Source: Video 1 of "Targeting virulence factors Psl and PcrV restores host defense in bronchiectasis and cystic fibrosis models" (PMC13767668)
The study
The authors film the lungs of living, anaesthetised, ventilated mice through a window in the chest (intravital spinning-disk confocal microscopy) to follow how resident and recruited immune cells deal with P. aeruginosa, given either as free (planktonic) bacteria or embedded in agarose beads, in wild-type mice and in mouse models of cystic fibrosis and bronchiectasis.

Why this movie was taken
It is the free-bacteria case, in a wild-type mouse with no beads and no treatment described. Blue: alveolar macrophages (in this study labelled beforehand with a dye given into the airway). Red: neutrophils (the exact label for this movie is not stated). Green: fluorescent planktonic P. aeruginosa. Single panel. Recording began 30 min after infection; the printed clock counts from the start of recording and runs from 0 to about 1 h 30 min. The methods describe z-stacks 50 µm deep in 5 µm steps with a 10× objective. Scale bar 100 µm.

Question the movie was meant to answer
How do alveolar macrophages and neutrophils each move and behave in relation to the free bacteria, and what happens to the bacterial signal over time?

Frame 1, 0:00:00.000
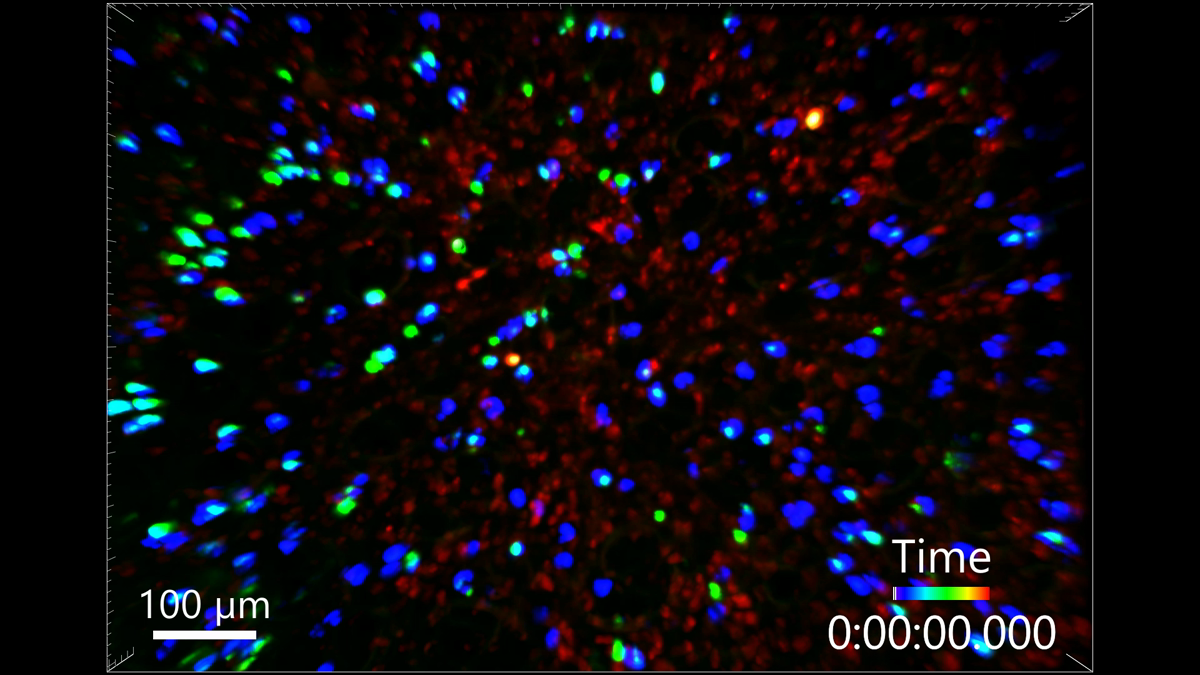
The alveolus has two phagocyte populations that reach bacteria by different routes. Alveolar macrophages live on the air side of the epithelium, where they crawl and engulf inhaled particles. Neutrophils are held in large numbers in the narrow capillaries of the alveolar walls, and from other work they can crawl there or cross into the airspace when macrophages and epithelium signal infection. Free P. aeruginosa, unlike bacteria embedded in beads, should be small and accessible enough to engulf, so the movie tests which phagocyte takes them up and whether their signal then falls.

Thirty minutes after infection, capture already looks well advanced. Many macrophages carry bacterial signal over part of their body, while others, including many in the close-up, carry none, so the bacterial load is uneven across the tissue. Much of the bacterial signal forms cell-sized patches, far larger than a single rod, which suggests many bacteria packed in or on a phagocyte. Patches without macrophage dye may be free clusters or bacteria in unlabelled cells. Neutrophils are already abundant between dark, probably air-filled spaces, but only a couple of bright spots combine neutrophil and bacterial signals. Because the stack is about 50 µm deep, overlap alone cannot prove ingestion, and one frame cannot show movement.

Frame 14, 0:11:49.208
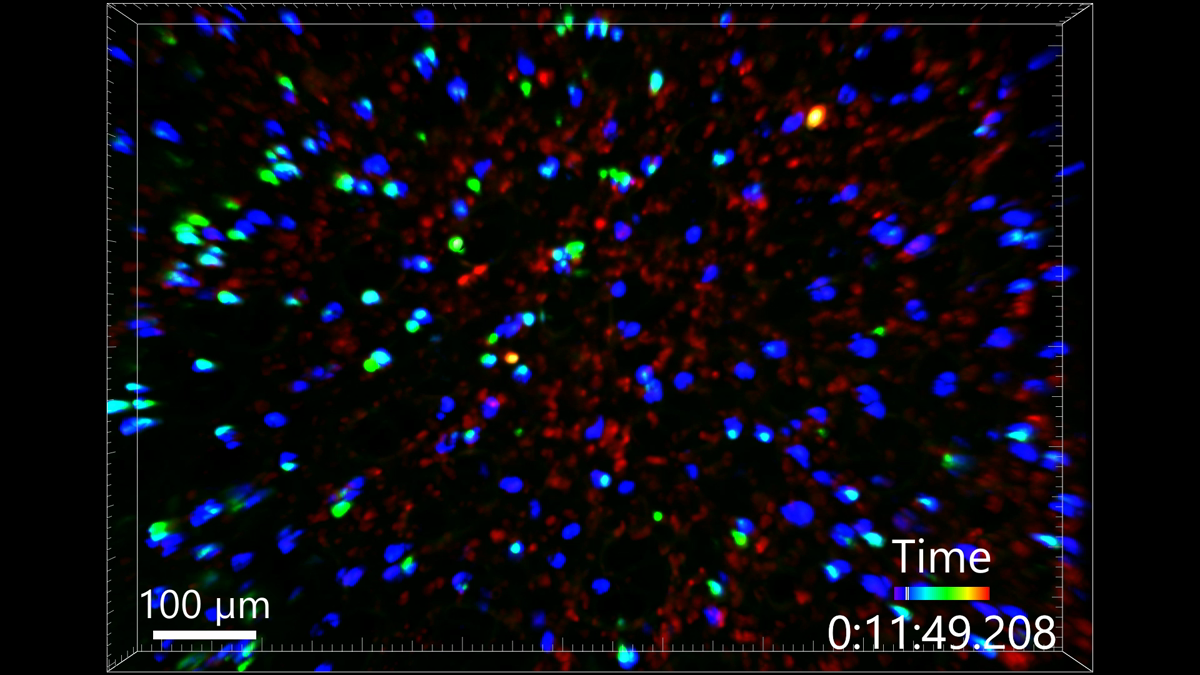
Over these 12 minutes, macrophages work almost in place while many neutrophils change position. Most macrophages shift by less than about a cell width and keep their bacterial load, as expected of resident cells patrolling locally on the alveolar surface. Two dense neutrophil groups beside central macrophages are present in the first two minutes and have loosened by about 3:40. That fits crawling or passage through capillaries, but single neutrophils can rarely be followed at this spacing, and it is unclear whether any have entered the airspace. Not all neutrophils are mobile: about a third of the spots lie where spots lay at the start, against about a tenth expected by chance, so a sizeable minority probably sit still, perhaps held in the capillaries. An elongated pair left of centre shifts only about 5 µm.

Several bacterial patches that lacked macrophage dye, mostly on the left, now overlap it, probably because macrophages reached or engulfed them, though a small depth shift could do the same. One small patch near a central macrophage row fades, but the total bacterial signal has fallen by no more than about a tenth, so there is no broad clearance yet. Fluorescence can outlast bacterial death, so persistence does not show survival. The two bright spots combining neutrophil and bacterial signal also remain, with no general gathering of neutrophils on bacteria.

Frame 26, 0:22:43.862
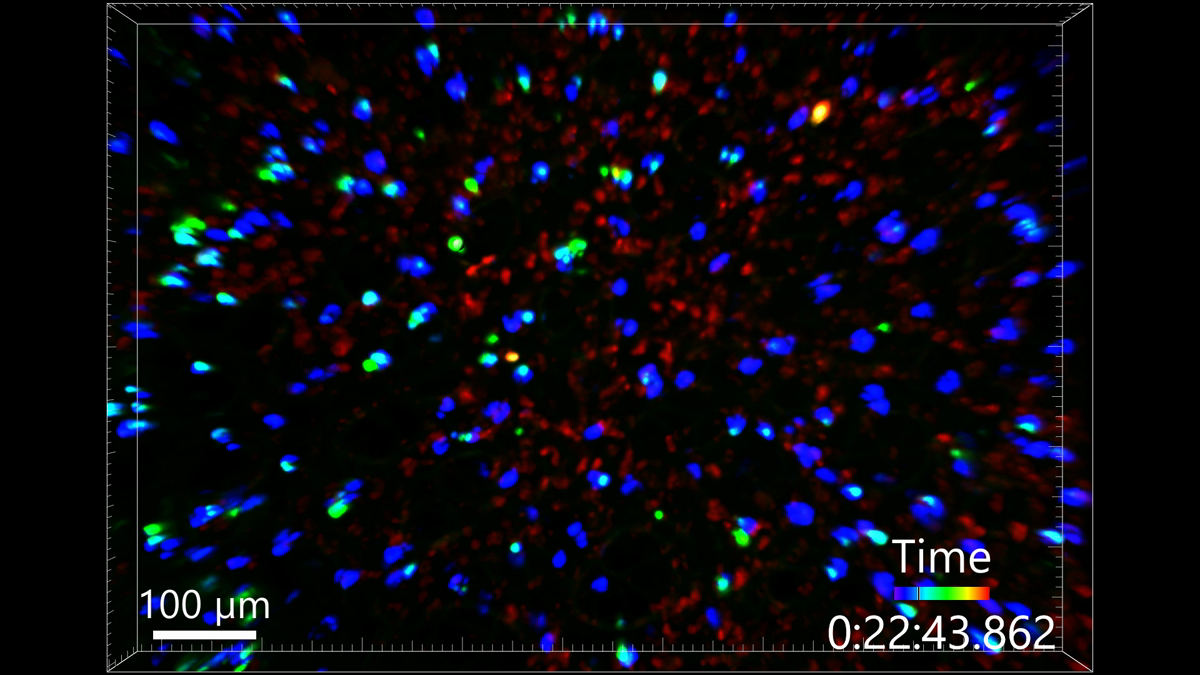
Alveolar macrophages take on more of the free bacteria while changing shape locally, and neutrophils keep redistributing around them. Most macrophages stay within about a cell width of where they were. One on the right goes from compact to stretched and lobed by about 17 min and stays that way, as expected of a cell probing or crawling over the alveolar surface. Bacterial patches without macrophage dye drop to about half of their number at 12 min. Several of them, including two near the top, have gained dye overlap rather than faded, so uptake probably explains part of the drop, though depth shifts remain possible.

Neutrophils thin out from a dense group below centre and become more numerous beside the elongated pair, which itself creeps by roughly 10 µm. In the upper centre, neutrophil signal newly overlaps a bacterial patch beside a macrophage from about 19 min and remains, suggesting contact, or a neutrophil lying above or below. This is local; most patches attract no visible cluster.

Bacterial signal has begun to fall and is about a fifth below its starting level, while the macrophage dye is unchanged. That fits early degradation or quenching inside macrophages, but the tissue background in the same channel also dims, so bleaching probably contributes.

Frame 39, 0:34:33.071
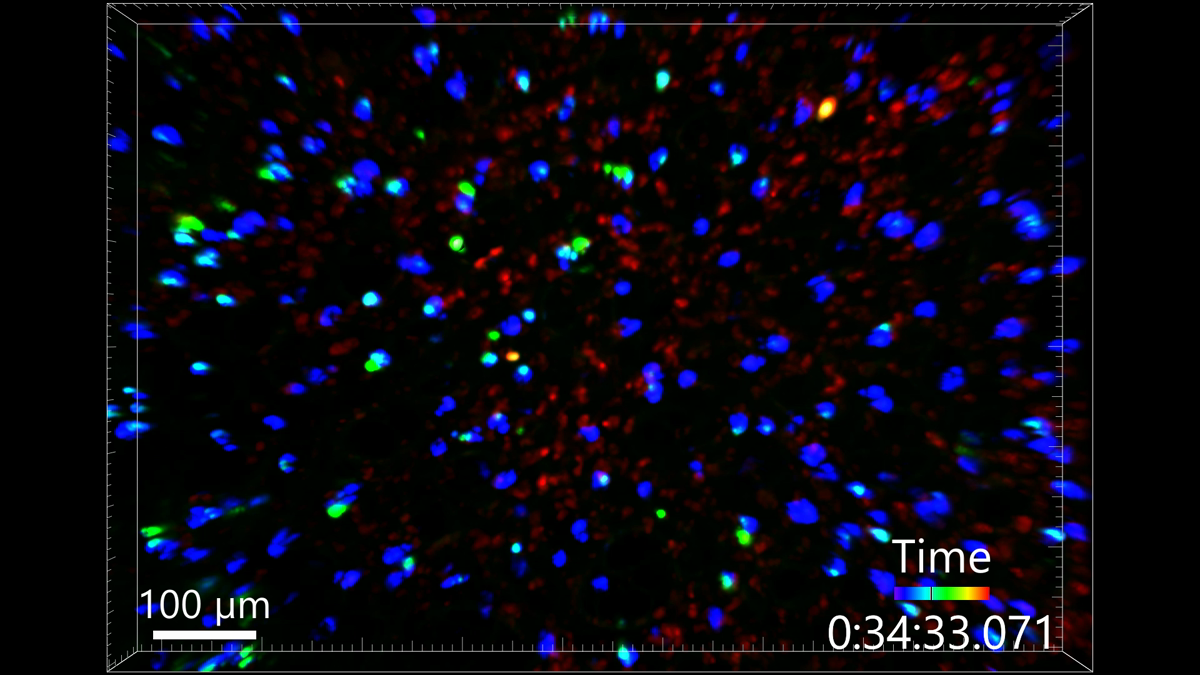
Macrophages keep taking custody of bacteria, while neutrophils make only brief visits. On the right, a macrophage that lay just beside a small bacterial patch reaches it by about 30 min, and from about 33 min the patch sits over its edge. This is probably local crawling followed by contact or uptake. In the upper left, another patch overlaps macrophage dye more strongly.

The neutrophil overlap noted in the upper centre is gone by about 25:30, after several minutes, but the bacterial patch stays, so that encounter was transient, or the neutrophil was passing above or below, and it did not remove the bacteria. Neutrophils left of centre are densest near 29 min and then disperse, fitting continued trafficking rather than stable swarming. The elongated pair creeps on by about another 10 µm, and the two spots with combined signal persist.

Bacterial signal is now about a third below its starting level, with many patches dimmer and a few toward the right edge fading. Macrophages stay as numerous and as bright with dye, which argues against a general change of depth. Degradation in macrophages and bleaching remain possible together.

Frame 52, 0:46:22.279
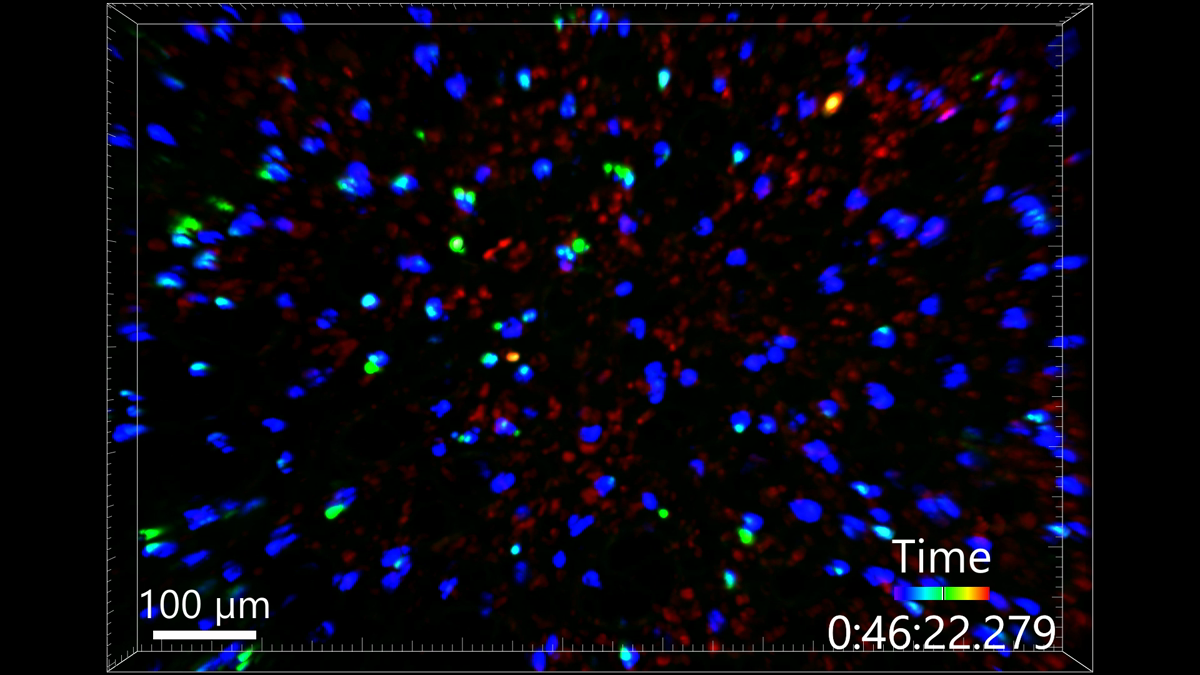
A central macrophage reaches out and captures a bacterial patch. It extends a thin process from about 0:36, touches the patch by 0:38, and then the process shortens and draws the patch toward the cell body, so that by 0:46 the two lie side by side. The coordinated movement favours true contact over chance overlap in depth, and shows how a nearly sessile cell can collect bacteria beyond its edge.

A macrophage right of centre grows lobed and narrows the gap to its neighbour after about 40 min, probably by extending its membrane over the alveolar surface. A neutrophil overlaps it near 44 min but is gone two minutes later, so even apparent contacts between phagocytes are brief. In the upper left, a compact bacterial patch capping a macrophage becomes two lobes and stays that way. Its carrier may be rearranging its cargo, or a clump may be breaking up.

Neutrophils gather in the upper right and below centre around 43–45 min, then loosen, again without converging on the main bacterial patches. The elongated pair keeps creeping, and both combined-signal spots persist.

Bacterial signal is now more than 40% below its starting level across the field, with macrophage dye unchanged. The faint patch near the right edge dims along with the macrophage beside it, so there a depth shift is likelier than killing.

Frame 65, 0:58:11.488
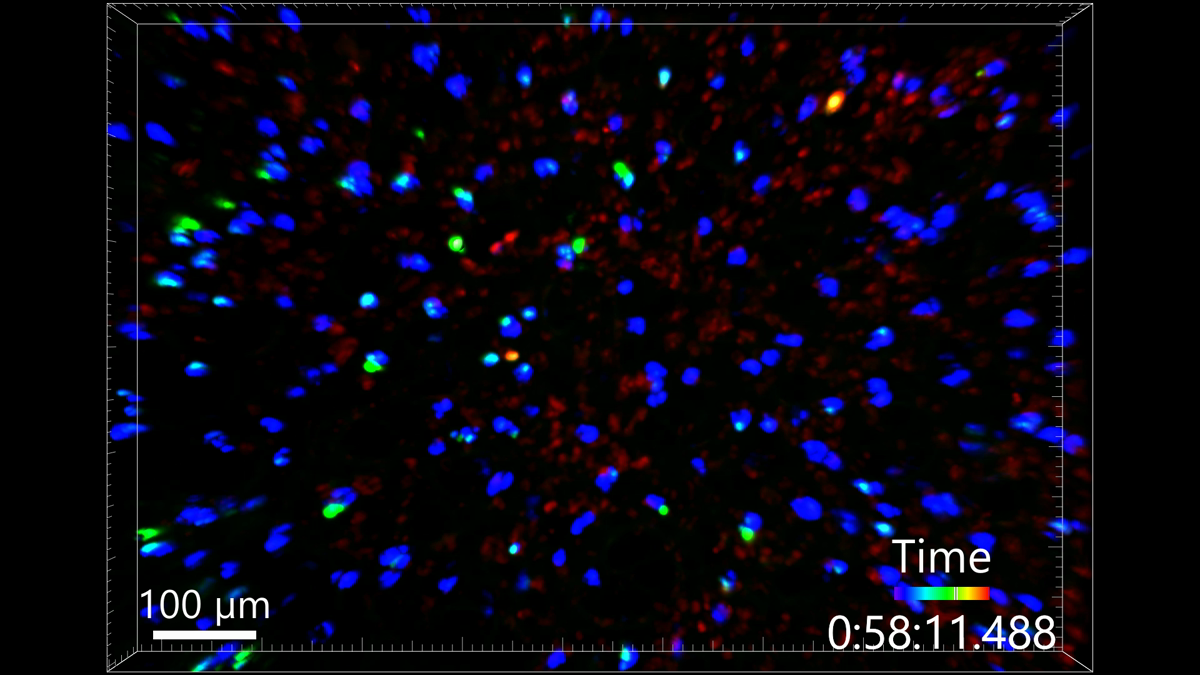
Macrophages appear to be gathering up loose bacterial material by reaching over short distances, and the bacterial signal keeps falling. The central macrophage that drew in a bacterial patch finishes the capture: the patch slides from the cell's side to lie wholly within its dye by about 54 min, the clearest sign of engulfment so far. In the upper centre, a two-part bacterial patch beside a macrophage stays split until about 54 min, then becomes one compact mass against that cell by 56 min. Lower down, another macrophage stretches until it abuts a patch it had been separate from. The last two fit membrane extension followed by contact, though overlap in depth cannot prove uptake. The two-lobed patch in the upper left is compact again, with more macrophage overlap, so its earlier split was not lasting dispersal.

Near the right edge, a macrophage's bacterial signal weakens while its dye remains visible, which could be degradation or a partial depth shift. Neutrophil signal crosses it briefly near 50 min. Neutrophils thin in the upper right and collect at and below the centre, still without swarming on bacteria; both combined-signal spots persist.

Across the field, bacterial signal is now less than half to about half of its starting level, and fewer macrophages carry detectable signal. Capture is therefore accompanied by substantial loss of signal, through degradation, quenching, bleaching or a mixture.

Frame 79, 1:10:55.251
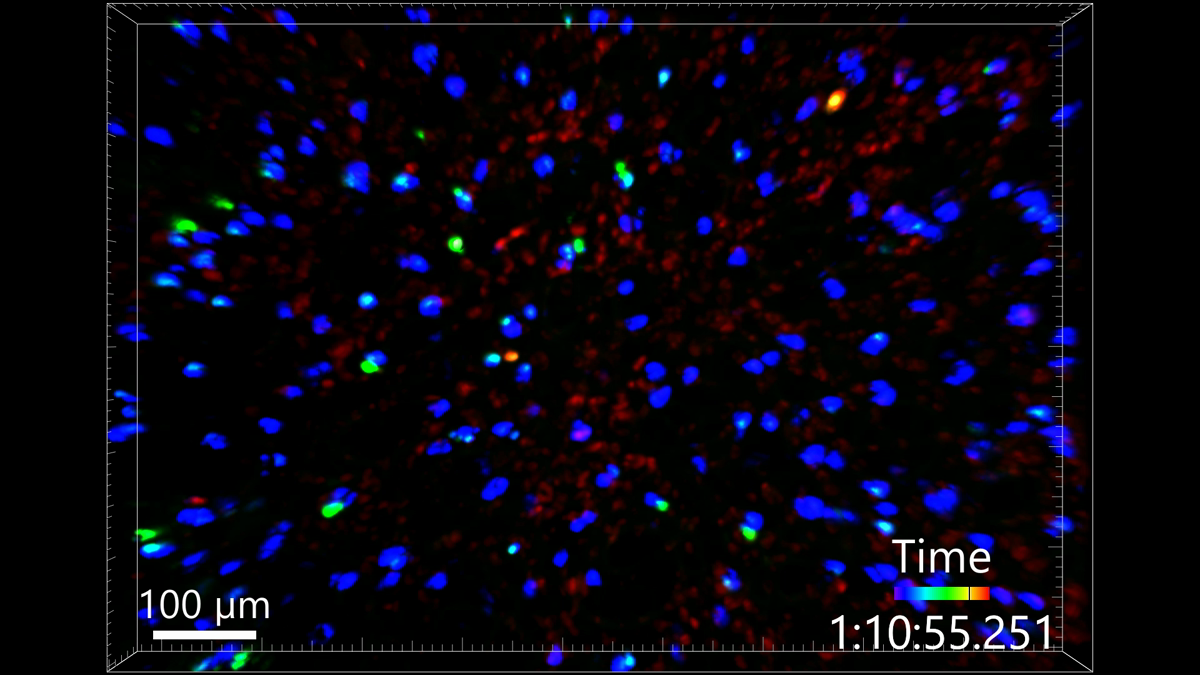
Macrophages hold most of the remaining bacteria, and one of them appears to take up a neutrophil or a piece of one. A bright neutrophil spot lies just beside a bacteria-poor macrophage near the right edge at about 1:03–1:04. By 1:06 the signal lies over the cell, and it stays there to the end of this interval. That order, approach and then lasting overlap, fits adhesion or engulfment of a neutrophil or its debris, though cells stacked in depth could look the same. Just below, a bacteria-carrying macrophage is overlapped only intermittently, near 1:03 and 1:09.

In the lower right, a rounded macrophage stretches toward its neighbour from about 1:04, probably by extending a process along the alveolar surface. The upper-centre bacterial mass is two-part again, with less signal outside the macrophage, so its earlier consolidation was not lasting; the bacteria may be repacking or partly taken up.

Neutrophils crowd below centre near 1:00, then spread, and later increase in the upper centre, consistent with continued trafficking. Both combined-signal spots persist. Bacterial signal has fallen to about 40% of its starting level while macrophage number and dye hold steady, so the decline is field-wide rather than confined to a few cells.

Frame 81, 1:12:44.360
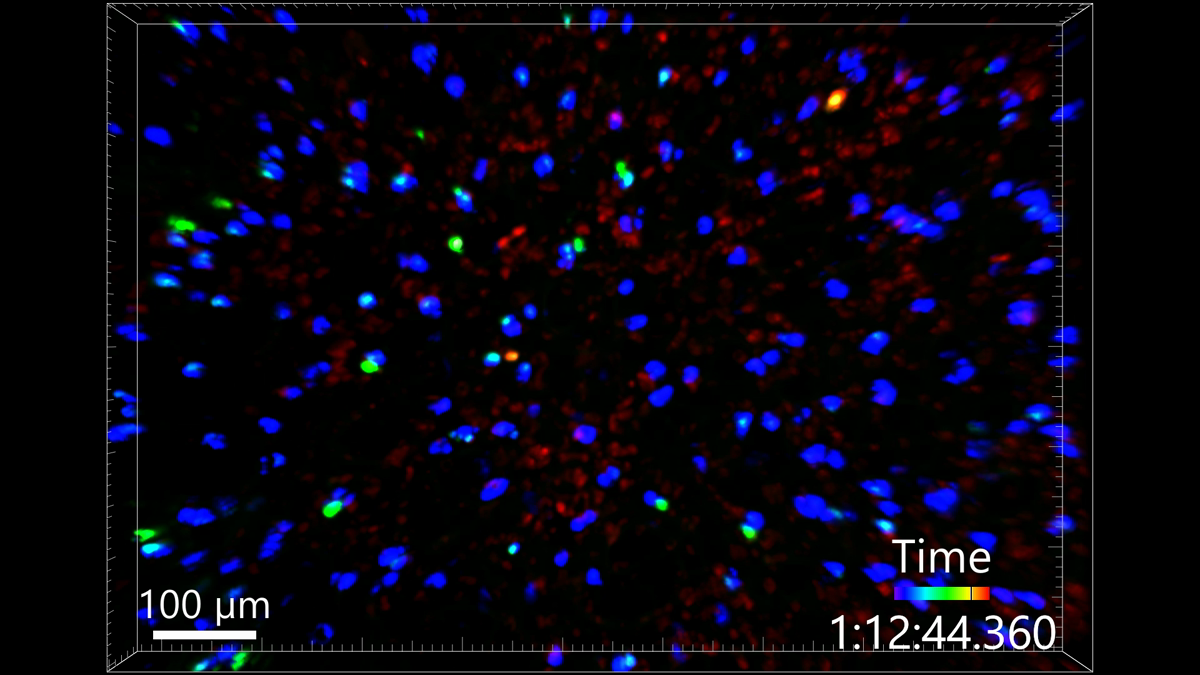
About half of the neutrophils change position over these two minutes while the rest hold theirs, and macrophages and the bacteria they hold barely change. In the upper centre, neutrophil signal newly covers a bacteria-free macrophage by 1:11:50 and is still there a minute later. Nearby, the overlap at the lower edge of a bacteria-carrying macrophage is lost by the end, while its cargo and the adjacent bacterial patch stay. Brief contact could explain both, as could neutrophils passing at another depth, perhaps in capillaries of the alveolar wall.

The overlap on the bacteria-poor macrophage near the right edge persists, so that association still looks longer-lived than most. On a macrophage below centre, neutrophil signal shifts from the middle toward one side, which argues for a separate cell or fragment moving over or within it rather than uniform dye spillover.

The two-part upper-centre bacterial mass and both combined-signal spots are unchanged. Neutrophil movement is therefore not producing visible bacterial removal on this timescale.

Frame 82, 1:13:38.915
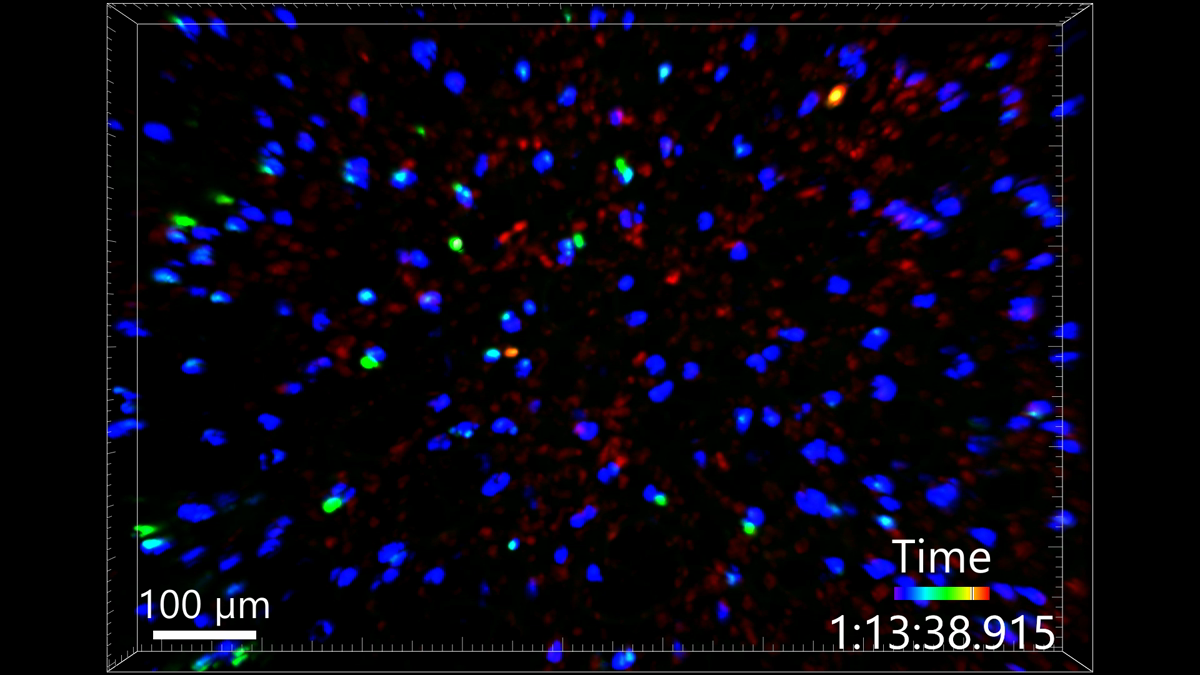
Nearly half of the neutrophils change position within this minute, while macrophages stay put and keep their bacteria. The bacteria-carrying macrophage near the right edge, overlapped only intermittently before, gains neutrophil signal again, yet its bacterial signal stays. In the macrophage cluster to the upper right, neutrophil signal persists on one cell and newly appears at the cluster's far end. These fit neutrophils brushing past resident cells, or passing at another depth in the alveolar wall.

The bacteria-poor macrophage above it still carries neutrophil signal, supporting a more stable association, though not proving engulfment. The upper-centre macrophage covered a minute or two ago keeps some of its overlap.

A brighter neutrophil, or tight pair, appears just right of centre, away from the bacterial patches, so this arrival gives no sign of recruitment to them. The upper-centre bacterial mass and both combined-signal spots are unchanged. The whole field shifts together by about 4 µm, which is tissue drift rather than macrophage migration.

